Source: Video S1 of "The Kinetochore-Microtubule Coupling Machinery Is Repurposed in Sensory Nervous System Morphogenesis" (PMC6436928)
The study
The authors ask whether KNL-1 and other kinetochore proteins, known for linking chromosomes to spindle microtubules in dividing cells, have any role in post-mitotic sensory neurons of C. elegans embryos. They use a GFP degrader, expressed from the dyf-7 promoter (active in most head sensory neurons, mostly after division has ended), to remove GFP-tagged proteins.

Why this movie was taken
It compares the amphid bundle, a cluster of 12 sensory neurons on each side of the head that forms dendrites during early embryo elongation, in three live embryos. Left: degrader with no GFP-tagged target (control). Middle: degrader with KNL-1::GFP as the only KNL-1. Right: the same plus a degrader-resistant KNL-1::mCherry transgene under the knl-1 promoter. Greyscale shows a plasma membrane marker driven by the dyf-7 promoter. Frames are projected confocal z-stacks (11 planes, 0.5 µm apart), taken every 1 min; the clock is h:min and runs from 00:00 to 00:20. Scale bar 2.5 µm.

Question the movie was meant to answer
How do the shape and length of the amphid dendrite bundle change over time in each of the three conditions, and do they differ?

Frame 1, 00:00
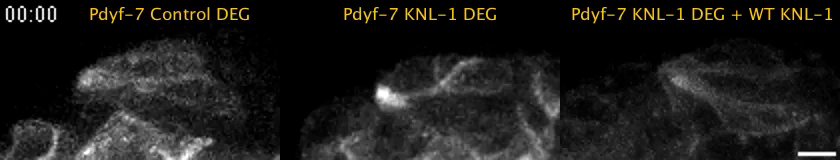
The amphid neurons on one side of each head are gathered at a shared tip and are about to build their dendrites together. From other work, these neurons and their glia meet in a rosette whose centre is attached to the forward-migrating epidermis by DYF-7 and partly redundant adhesion proteins, and is carried to the nose over 60 to 90 minutes while the cell bodies stay largely put; the cell bodies move back only later (PMC6400498). Each dendrite is therefore largely drawn out behind an attached tip, and its microtubules and actin probably must remodel to support that shape. KNL-1 normally scaffolds the microtubule-binding Ndc80 complex at kinetochores. Removing it after most of these cells have finished dividing asks whether it also acts in dendrite building, and the degrader-resistant copy tests whether any defect is due to KNL-1 loss.

All three groups already converge on one focus, probably the anterior end, but they do not start alike. In the control and rescue embryos, cell-body outlines taper broadly to the tip. In the KNL-1-degraded embryo, marker is packed into a bright, compact tip, and a thin strand runs back about 4.5 µm to a fork that outlines a cell body. KNL-1 itself is not visible, so convergence may have happened before it was lost. With one embryo each, staging, tilt or marker expression could explain this starting difference.

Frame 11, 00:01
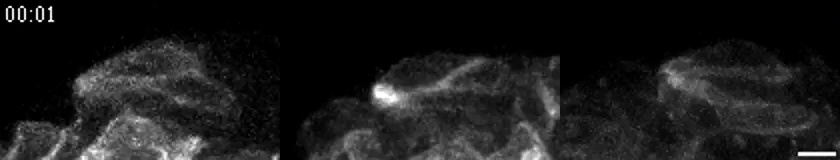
In all three embryos the amphid neurons are still joined at one tip, and no thick dendrite shaft has formed. In the control and KNL-1-degraded embryos, the tip lies only 0.2 to 0.3 µm farther forward. That would fit the start of towing by the epidermis, but a single one-minute step this small could equally be the whole head shifting.

In the KNL-1-degraded embryo, the marker at the tip now spreads into a short wedge running back into the thin strand. Membrane from several converging endings probably overlaps there, and a slight tilt would change how it projects. The rescue neurons shift equally little, with more marker at their shared point and clearer cell-body outlines. The joined endings therefore hold together in the degrader embryo so far, and any role for KNL-1 in elongation is still untested.

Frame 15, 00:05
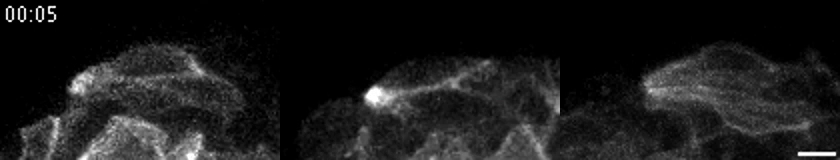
The amphid tips are now moving forward in all three embryos, by about half a micron over four minutes in the control and KNL-1-degraded embryos and a micron or slightly more in the rescue, whose tip also drops toward the underside of the head. In the control, the rear of the group edges back by roughly half a micron while neighbouring cells barely shift, and in the rescue the rear stays roughly in place, so these neurons are lengthening rather than just drifting. This fits towing of an anchored tip, though the pulling epidermis is unlabelled.

The KNL-1-degraded neurons also lengthen at this point: the thin strand between the tip and the cell-body fork grows from about 4.5 to 5.5 µm or a little more. The joined endings also tighten. Membrane marker gathers into a compact tip in the control by 00:05, the degraded embryo's wedge narrows back to a spot, and rescue membranes draw into a sharper point. The control's late brightening shows that a bright, compact tip is not specific to KNL-1 loss. No thick dendrite shaft has formed anywhere, and attachment and early extension still proceed in the degrader embryo.

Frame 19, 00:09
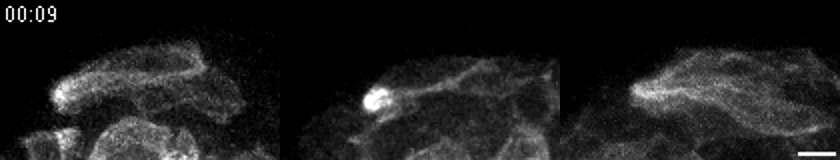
The amphid neurons now behave differently across the three embryos. In the control, the joined tip moves forward about 1.1 µm in four minutes, mostly in the second half, while the rear of the group and the neighbouring cells stay roughly in place, so the neurons keep lengthening. The membrane behind the control tip also narrows into a band, probably the start of a dendrite shaft. The rescue tip gains a bit less, about 0.8 µm, mostly in one step by 00:07, and ends as a tapered point.

The KNL-1-degraded tip advances only 0.1 to 0.2 µm and dips slightly, so the lengthening it showed up to 00:05 has stalled. Its endings stay gathered and connected to a cell body by the same thin strand, and a shorter strand is faintly visible beneath it. Attachment therefore seems intact while extension lags. KNL-1 may be needed for the microtubule or actin remodelling that lets attached dendrites lengthen, and the rescue's advance supports a KNL-1-specific effect. With one embryo each, a slower developmental pace or a tilted bundle remains possible.

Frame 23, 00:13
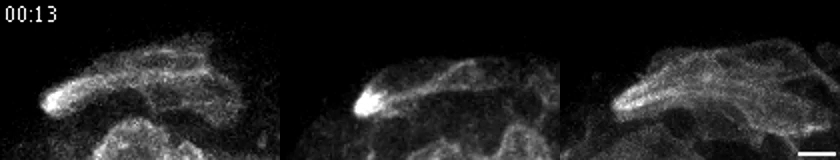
The amphid neurons are now drawing out a recognisable dendrite bundle in the control and rescue embryos. The control tip advances about 0.7 µm, mainly after 00:10, while the rear of the group stays nearly in place. Behind the tip, membranes gather into a curved band, with a clear gap opening beneath it, so a shared shaft is emerging from the tapered cells. The rescue tip gains about 1.2 µm, fastest up to 00:11, and nearly parallel membranes now run back from it, probably neighbouring dendrites packed side by side.

The KNL-1-degraded tip also moves again, by about 0.7 µm, so its earlier lag was not an arrest. However, membranes behind it shift forward too, leaving little clear lengthening, and the bright endings form a short wedge rather than a longer shaft. Attachment and some forward pull therefore persist, while reshaping into a bundle may be impaired. Delayed development or a different viewing angle could still contribute.

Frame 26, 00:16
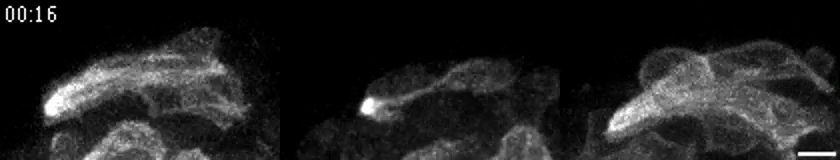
The rescue amphid bundle keeps extending at its tip while the other two tips stop. Its tip moves about 1.5 µm, mostly downward around the curve of the head rather than straight forward. Some rear membranes shift too, so not all of this is lengthening. A rounded cell now stands out beside the bundle, and the membranes ahead of it form a tapered shaft, so dendrites and cell bodies are becoming distinct.

The control tip makes no forward gain and dips only 0.2 to 0.3 µm, but the rear of its group appears to slide back by about half a micron while neighbouring cells do not. The neurons may therefore still be lengthening from the cell-body end. Membrane signal also fills a longer stretch behind the tip and runs back in parallel bands, probably packed dendrites.

With KNL-1 degraded, the tip slips back about 0.4 µm, and membranes behind it mostly slip back too, which looks more like the group shifting than the process retracting. The bright wedge shrinks to a spot, joined to a cell body by the thin strand present since the start, now with only a short stub beneath it. The strand is about half a micron wide, against roughly 2 µm for the control and rescue shafts. KNL-1 may help organise the bundle's cytoskeleton, although rotation or focal shift could hide other dendrites.

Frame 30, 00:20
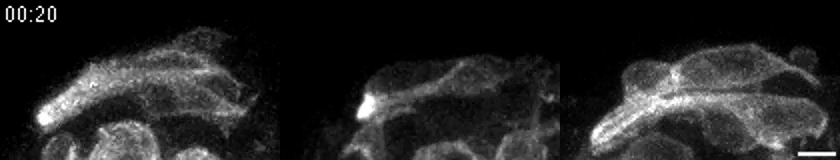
The control and rescue neurons now carry a distinct multi-dendrite shaft. The control tip advances about 0.8 µm, forward and down the head's curve, mostly by 00:18, while its rear stays nearly in place, so its tip resumes moving after the pause. At its rear, a thin process about 2 µm long sticks out behind a cell body at 00:18 and is still partly visible at 00:20; it is possibly an axon starting, though a neighbouring neurite is not excluded. The rescue tip gains about 1.3 µm; the rounded cell beside it moves forward about as far, mostly before 00:18, and the rear also shifts somewhat, so much of this is shared tissue motion. Its shaft narrows into bright parallel membranes, probably tightly packed dendrites.

With KNL-1 degraded, the tip regains only about 0.4 µm with its membranes moving along. Its bright spot broadens into a wedge from 00:18, and the shorter second strand seen on and off since 00:09 is clear again below the first, so more than one dendrite is probably attached. Membrane also runs down from beneath the tip and could belong to a neighbouring cell.

The joined, attached tip thus persists in the degrader embryo, but extension into a thick bundle falls short and the resistant copy supports it. From other work, neuronal KNL-1 and its partners depend on Ndc80's microtubule-binding interface, yet amphid microtubule organisation looked normal in a study of axons lacking KNL-1 (PMC11238089), and KNL-1 shapes actin in another neuron (PMC11613958). This membrane marker cannot tell these routes apart, and there is one embryo per condition.

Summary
Amphid neurons build dendrites together. From other work, their endings form a tip attached to the migrating epidermis, which carries it noseward while the cell bodies stay largely put (PMC6400498), and the cytoskeleton probably must support the stretched shape. At 00:00 the neurons in all three embryos already converge on one tip, but the KNL-1-degraded group already looks different, with a bright compact tip and a thin strand instead of a broad taper. By 00:05 all three lengthen a little. By 00:09 the control and rescue tips have moved on by about 1 µm, whereas the degraded tip almost stalls. From 00:09 to 00:13 control and rescue membranes begin gathering into a shaft. The degraded tip moves again, but with the membranes behind it, so with little clear lengthening. At 00:16 the control tip pauses, though its rear edges back and its shaft fills with parallel membranes, and the rescue keeps going. By 00:20 both have thick shafts bending down around the head. The degraded neurons keep a bright tip joined to the cell bodies by thin strands. In these embryos KNL-1 appears to help neurons elongate as a packed bundle. Attachment holds in the degrader embryo, but convergence came before the movie and possibly before KNL-1 was lost.

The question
The bundles differ. Between 00:00 and 00:20 the control tip travels just under 4 µm and the rescue tip about 6.5 µm, part of it shared tissue motion, but the degraded tip only about 1.5 to 2 µm. These are tip displacements, not full bundle lengths. Control and rescue bundles change from a taper to a long, curved shaft roughly 2 µm thick, while the degraded bundle remains a compact tip with strands mostly under 1 µm wide. The stall shows at 00:09, and the shape difference, hinted at from the start, is clearest at 00:16 and 00:20. The movie answers the question clearly for these embryos but only partly in general: there is one embryo per condition, with uncertain staging and orientation. It shows neither KNL-1 loss nor the cytoskeleton.

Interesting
1. Membrane marker stays concentrated at the degraded tip throughout, while in the control and rescue it spreads along the shaft. At 00:20, signal 3 µm behind the degraded tip is about 40% of the tip's displayed brightness, against more than 80% in the other two. Endings may be crowded because they cannot extend, or membrane may be retained there. Low confidence in the cause, since expression, display scaling and tilt vary. Single-neuron labelling and apical junction markers would test this.

2. A thin strand joins the degraded tip to a cell body from 00:00, lengthens by about a micron by 00:05, and gains a shorter partner seen on and off from 00:09. Individual dendrites may form while side-by-side packing fails, or some neurons may be unlabelled or out of focus; its presence at the start means the difference arose before the movie. Low to moderate confidence. Earlier imaging, counting dendrites with single-cell labels, and following adhesion proteins such as SAX-7 would separate these.

3. Control and rescue tips advance unevenly and turn down the head's curve. While the control tip pauses at 00:13 to 00:16 its rear edges back about half a micron, and a thin process sticks out from its rear by 00:18, possibly an axon. Pulling may be intermittent with some stretch coming from the cell-body end, or the embryo may be moving. Moderate confidence in the uneven motion, low in its cause. Faster imaging with epidermal, axonal and microtubule markers, plus laser cuts of the shaft, would test it.

